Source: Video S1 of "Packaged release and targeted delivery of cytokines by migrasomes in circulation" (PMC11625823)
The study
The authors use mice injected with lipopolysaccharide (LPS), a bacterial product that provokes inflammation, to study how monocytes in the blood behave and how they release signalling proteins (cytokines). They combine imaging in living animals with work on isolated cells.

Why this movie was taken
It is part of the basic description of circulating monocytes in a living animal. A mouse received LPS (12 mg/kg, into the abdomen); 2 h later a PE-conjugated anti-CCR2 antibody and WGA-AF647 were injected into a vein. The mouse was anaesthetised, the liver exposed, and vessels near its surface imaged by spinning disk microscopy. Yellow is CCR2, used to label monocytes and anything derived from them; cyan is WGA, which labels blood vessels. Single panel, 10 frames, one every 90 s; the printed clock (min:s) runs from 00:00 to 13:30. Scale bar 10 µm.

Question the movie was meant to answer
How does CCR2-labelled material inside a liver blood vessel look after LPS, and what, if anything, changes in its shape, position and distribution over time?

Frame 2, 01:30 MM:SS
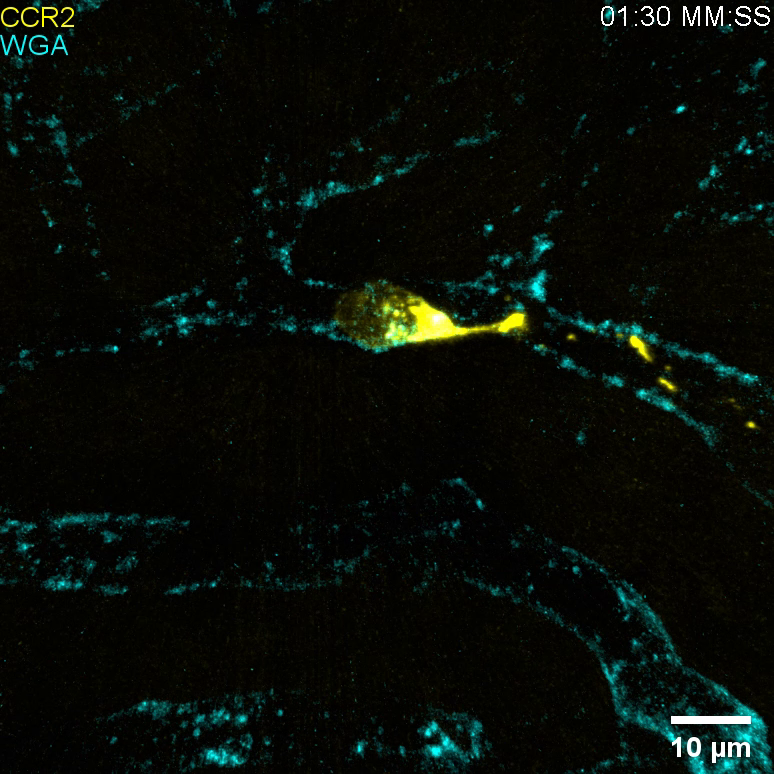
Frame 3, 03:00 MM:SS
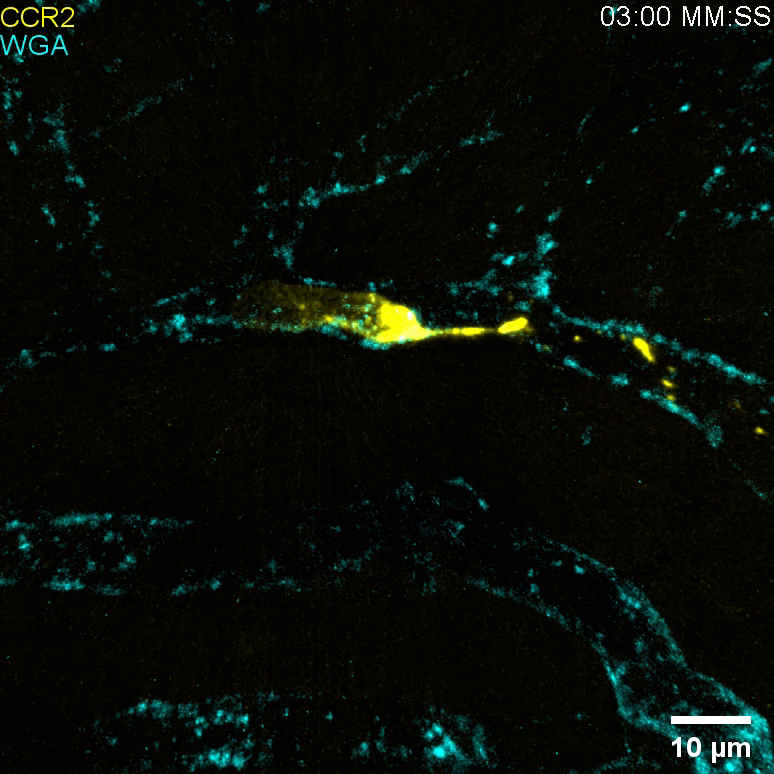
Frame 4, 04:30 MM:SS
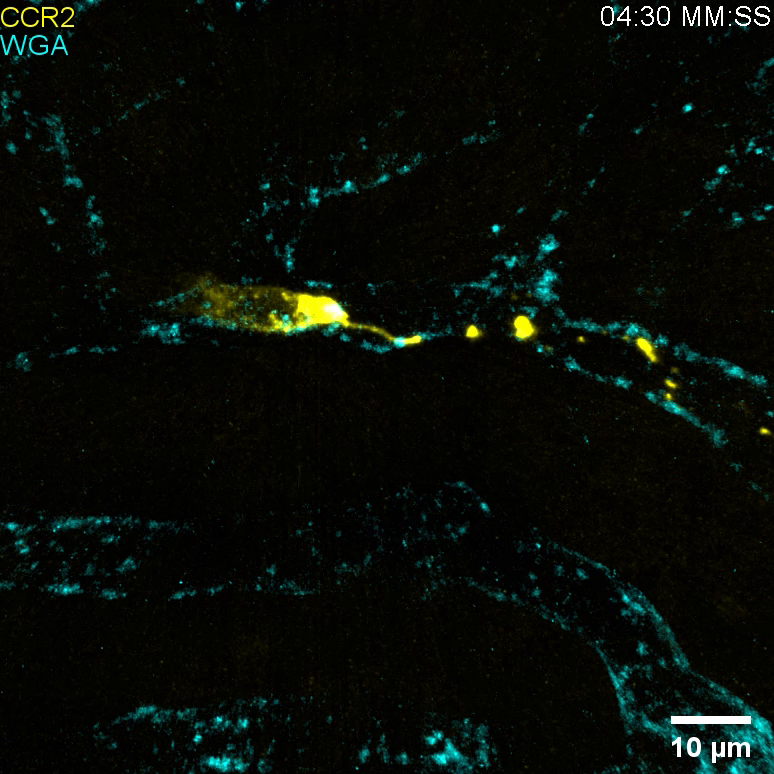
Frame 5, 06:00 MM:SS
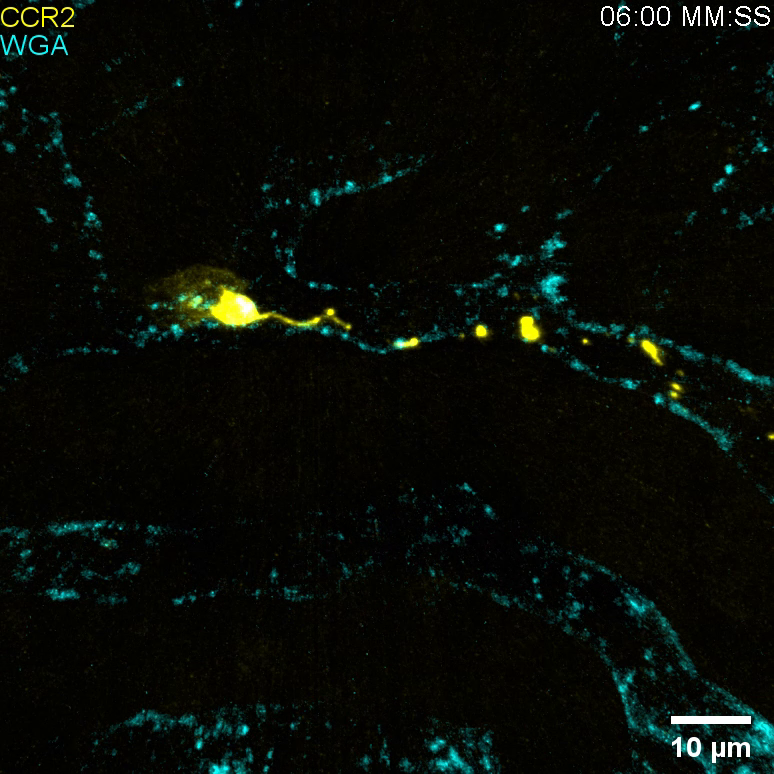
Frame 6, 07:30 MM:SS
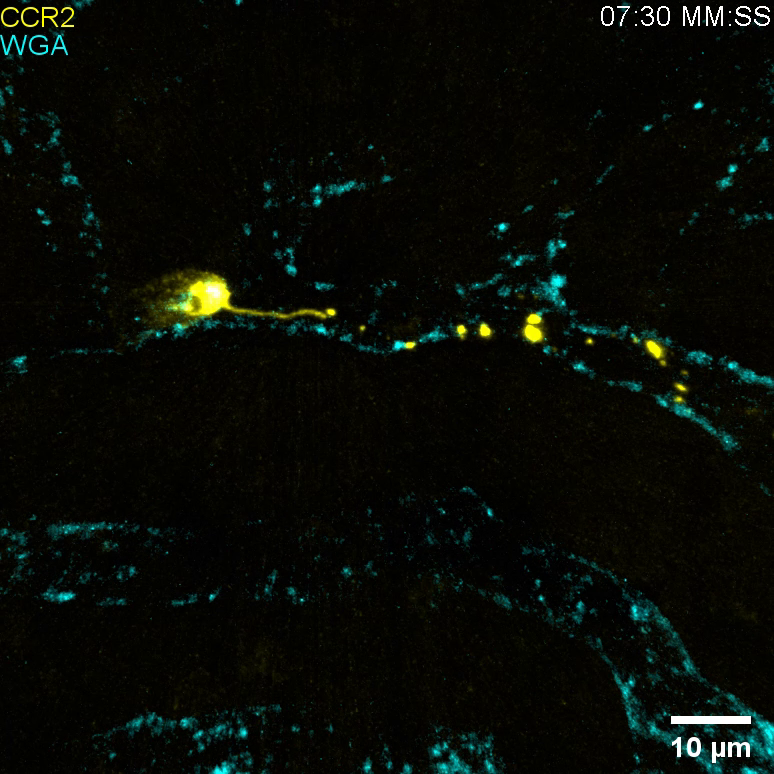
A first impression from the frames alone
One monocyte leaves a serial trail: rear membrane anchors, is drawn into a beaded tether, breaks, and stays in the vessel. Seen: the CCR2-rich rear splits into a knob on a tether (01:30). The tether stretches and beads (03:00) and separates into knob and swelling (04:30). A rod then separates (06:00), then a small tip spot (07:30), then the tether-end bead (09:00). The larger pieces remain at 13:30, after the cell is gone. Established: migrating cells can leave retraction fibres and migrasomes. Inference: repeated anchoring and breakage lets one circulating monocyte lay receptor-bearing membrane along a capillary in minutes. That differs from a single fragmentation event, and the pieces could act as local signalling or adhesive sites after the cell leaves.

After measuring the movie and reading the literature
Crawling monocyte leaves a trail of membrane beads
In the liver of an LPS-treated mouse, one crawling monocyte pulls its rear into a thin thread that breaks step by step and leaves labelled beads in the vessel, which is what the source paper itself shows and marks with arrowheads.

What cannot be tested comes first. The movie has no integrin, tetraspanin or macrophage label, no flow measure, and no isotype or antibody-free control. What anchors the pieces, what they are and what they do are therefore inference.

What is seen, in one cell of one, is clear. After correction for local drift, the CCR2-rich rear of the monocyte is drawn into a thread with swellings. At 03:00 the neck behind the end knob is narrow but above background. At 04:30 two gaps reach background, a rod is separate at 06:00, a tiny spot at 07:30 and the thread-end bead at 09:00. Meanwhile the cell body travels about 36 um. The larger pieces keep steady signal after the cell leaves, with the caution that many pixels are saturated.

Some measurements spoil a neat one-break-one-piece story. The knob becomes two pieces after release, and a bead brightens among older pieces while the rod loses signal. Overlapping pieces or unseen movement between 90 s frames could explain both. Some particles were there before the movie began.

The full serial trail repeats in S2 (one followed cell) but not in S8, where three of six wild-type cells carry long rear fibres and one of six visibly drops a spot. S1 and S2 may be chosen examples, so I do not extend the claim to circulating monocytes in general.

Retraction-fibre breakage with migrasome-like shedding explains this best, at about 78%. Fibre breakage and beading are known from cultured cells. The paper adds tailed vesicles and a lower, not absent, count in Tspan9 knockout cells, both in the liver and in culture without anti-CCR2. The strongest rival is antibody-dependent fragmentation, where liver macrophages tear pieces from the rear of antibody-coated crawling cells. Intravenous antibody was used here, S8 cells are coated too, and in S2 pieces gather on a round body, so a contribution remains possible, at about 14% as main cause.

The source already shows the finding. Fig. 1a is this cell, mirrored, with arrowheads on particles 'detached from retraction fibers' that rise from one to four. Neutrophils shed similarly in LPS-treated mouse liver. What is left is possible splitting of one released piece, unproven. The observation is real, its serial nature is in the source paper, and its proposed function is untested here.

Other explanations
A. Antibody-dependent fragmentation: liver macrophages pull pieces from the rear of an antibody-coated crawling cell (about 14% as main cause). FOR: seen in liver sinusoids within minutes of intravenous antibody, from the trailing end, single or multiple pieces, about 60% of cells, none with isotype (PMC5585239); here anti-CCR2 was given intravenously. In S2 pieces gather on a faint round body from 08:00. S8 cells are also antibody-coated, though outside the animal, so they do not argue against it. AGAINST: beads string along a drawn-out thread at several places; shedding in culture without this antibody (Fig. S4a); Tspan9 dependence, though wild-type and knockout carry different fluorophores.
B. Shear-drawn tether of a rolling cell (about 4%). FOR: tethers to 20 um are known (PMC8230032, abstract). AGAINST: slow travel, 36 um in 9 min, and a slack, wavy tether at 06:00-07:30. Flow is not measured.
C. Cell death or blebbing (about 3%). AGAINST: the cell stays polarised and moving, with release only from the rear. Its fate after leaving the view is unknown.
D. Pieces from blood or other cells (about 1% for the main five). AGAINST: continuity at 01:30-04:30. Open for the bead at x=440.
E. Artefact: drift was corrected and no frame repeats; cannot explain the main order.

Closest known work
PMC11625823 (source, opened): nearest; same cell, same pieces, serial detachment marked. Left as new: only splitting or shifting of released pieces, in one cell, unproven.
PMC11251984 (opened): neutrophil migrasomes in mouse liver vessels by the same imaging, more after LPS; differs in cell type.
PMC7806483 (opened): neutrophil trails; elongated rear detaches with integrin dependence; cultured neutrophils.
PMC5674152 (opened): fibres break and migrasomes stay where formed, integrin-matrix pairing; cultured cells.
PMC9950420 (opened): swelling and pearling of fibres; same shape change, in culture and model membranes.
PMC5585239 (opened): antibody-dependent fragmentation in liver; similar look, different cell and cause.
PMC8230032 and PMC11291916: abstracts only.

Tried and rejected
Whole-image WGA registration gives less drift (20 px by 10:30) than the CCR2 particle (27 px), because tissue moves unevenly; local correction used, leaving some uncertainty at the left of the vessel, where pieces still slide a few px. Signal conservation as proof of fission: consistent for knob (96 to 64+32 thresholded units) and rod/bead, but saturation and a single component at every threshold before 07:30 prevent proof. My earlier estimate of travel (25-30 um) was not measured; it is 36 um. My earlier use of S8 labelling outside the animal as evidence against the antibody rival was wrong, since those cells are still coated. S3-S7 and S9 were not opened: cultured cells or isolated vesicles.

